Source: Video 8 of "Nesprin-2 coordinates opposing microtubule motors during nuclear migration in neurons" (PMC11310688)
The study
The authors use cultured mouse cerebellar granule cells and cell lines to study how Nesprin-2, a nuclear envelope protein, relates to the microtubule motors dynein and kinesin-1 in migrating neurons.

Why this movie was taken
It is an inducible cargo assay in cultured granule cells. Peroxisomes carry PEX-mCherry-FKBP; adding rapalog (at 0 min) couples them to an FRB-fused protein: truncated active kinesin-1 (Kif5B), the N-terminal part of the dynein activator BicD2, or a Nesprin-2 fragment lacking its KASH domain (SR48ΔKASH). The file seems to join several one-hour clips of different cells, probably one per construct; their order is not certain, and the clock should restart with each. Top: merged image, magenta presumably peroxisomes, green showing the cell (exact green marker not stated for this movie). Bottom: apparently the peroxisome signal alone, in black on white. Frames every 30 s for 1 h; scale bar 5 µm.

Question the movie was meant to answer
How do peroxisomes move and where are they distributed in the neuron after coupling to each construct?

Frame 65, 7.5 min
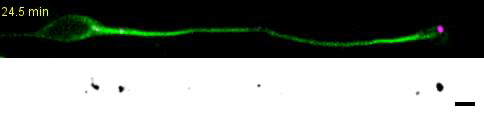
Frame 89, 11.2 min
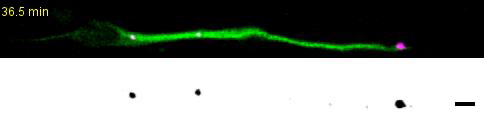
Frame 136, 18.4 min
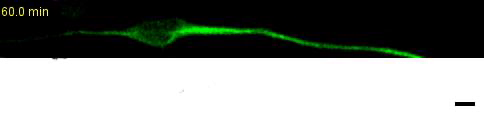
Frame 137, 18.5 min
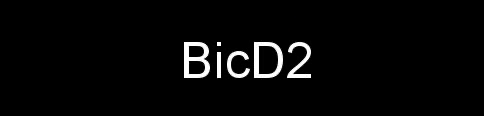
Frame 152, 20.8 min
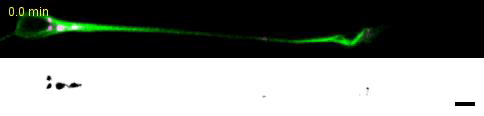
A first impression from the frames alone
A bend fixed in the field keeps its place while the soma advances, and kinesin cargo repeatedly appears at it. Seen: the main shaft bend stays at almost the same place from about 11 to 60 min, while the soma advances more than 20 µm toward it. Small peroxisomes lie at or close to this bend in separate sampled frames (11, 24.5, 39 and 50 min). At 33.5-39 min the bright, thick proximal shaft also ends there. The bend in the SR48 neuron where cargo stalls is likewise nearly stationary from about 26 to 48.5 min while its soma moves up. Inference: the bend may be a substrate adhesion that anchors the shaft, provides traction for the soma, and marks a change in the microtubule bundle where motors pause. Curvature alone, or chance sampling of passing cargo, could also explain it.

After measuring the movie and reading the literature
Neuron shaft bend stays put; cargo drives through
In one migrating neuron a bend in the leading process stays in place while the cell body moves about 23 µm toward it, but the neighbouring shaft is almost as still, and all three bright kinesin-driven packets that could be followed passed the bend without stopping.

A granule neuron extends a leading process and then moves its cell body along it. The first reader saw a bend in the Kif5B neuron's process that stays put as the soma approaches, with peroxisomes repeatedly at it, and suggested an adhesion that anchors the shaft and stops motors. Adhesion and force are not imaged, so that cause stays untested.

The stationarity is real in this one neuron. The curvature peak stays at x = 262 ± 5 px from 11 to 60 min, while the soma advances about 23 µm. But neighbouring shaft is almost as still: 0.21-0.23 µm sideways at the bend, 0.25-0.31 µm over the 30 µm around it. The bend is the shallow minimum, which leaves a local attachment possible.

The cargo claim does not hold. Spots at the four times exist, but 3 of 3 bright packets pass the bend, two quickly and one over about 1.5 min. The longest stay in the bend bin is two frames, against up to eleven elsewhere. None of six mid-shaft dwells lies within 2 µm; one lies 3.5 µm beyond. With such counts only strong enrichment is excluded. Curvature does not predict spot position (p = 0.46).

The bright shaft does not stop at the bend: its front reaches it at about 36 min and is 20 µm beyond at 37.5 min, as the tip retracts. It later falls back close to the bend.

The SR48 comparison is wrong as stated: that bend wanders and nearly vanishes at 33-34.5 min, though one cargo does rest near it for 3-5 min. Checking it brought out something that went against my first reading. The SR48 shaft swings by about 0.8-1 µm on either side of a still node (0.11-0.15 µm at x=250-270), a few µm beyond the bend. So holding can be local. A nearly invisible red spot is often there from 25 to 39 min; I do not build on it.

In V9 (BicD2) and V10 the shaft also holds its line as the soma advances. The paper does not discuss bends; Figs. 6, 7 and S5 and the review history were checked. Granule neuron somas sliding past fixed adhesions are already published (PMC4289176), and the attached leading process as mechanical support is standard. Verdict: real but ordinary stationarity, no demonstrated cargo stop, local attachment open.

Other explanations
(1) A local attachment at the Kif5B bend: open, about 15%. For: shallow minimum at x=250-260, 0.18 µm during buckling; a real local node exists in the SR48 neuron (1 of 3 neurons in Video 8). Against: x=310-320 is equally still without such a bend; the SR48 node is beside the bend, not at it. Decisive test (adhesion label, traction force) cannot be run.
(2) Motors pause at bends: about 7%. For: one slow packet near the Kif5B bend, one halt and one faint dwell 3.5-5 µm beyond it, one SR48 cargo resting 3-5 min near its bend. Against: bin occupancy, run length, curvature null in Kif5B (p = 0.46) and SR48 (p = 0.14).
(3) Unlabelled fibre or cell fixing the path: cannot be seen; compatible with the rail reading. Fig. S5B shows many neighbouring fibres in such cultures.
(4) Drift or registration: about 3%; soma, tip and cargo move while the debris spot stays about put.

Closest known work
Nearest: PMC4289176 (opened): granule neuron somas slide past fixed adhesions in culture on glial fibres. Same: fixed attachment while the soma advances; differs: adhesions labelled, no bends or peroxisomes.
PMC7490296 (opened), review: attached leading process under tension, granule cell contraction centre in its proximal part, detachment tests of Jiang 2015.
PMC7080992 (opened), review: actomyosin between nucleus and leading-process adhesions pulls the nucleus.
PMC5544698 (opened): proximal axon microtubule array stationary to the substrate; adhesion friction.
PMC7873188 (abstract only): vesicles pause at microtubule ends.
Searches for bends or curvature and transport found no report of cargo stopping at neurite bends. Left as new: only the individual geometry of these two shafts.

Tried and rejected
Strong cargo enrichment at the Kif5B bend: rejected by bins, rotation null, run length and dwell search; the same tests detect long stays elsewhere. Bright shaft ending at the bend as a lasting boundary at 33.5-39 min: rejected. SR48 bend stationary: rejected. My own first claim that the whole middle shaft is always equally fixed: dropped after the SR48 node was measured. The first packet tracker lost tracks before the bend, so positions were read from the spot list. V10 values beyond x=270 are unusable (scale bar), and the BicD2-clip apex search was too noisy.

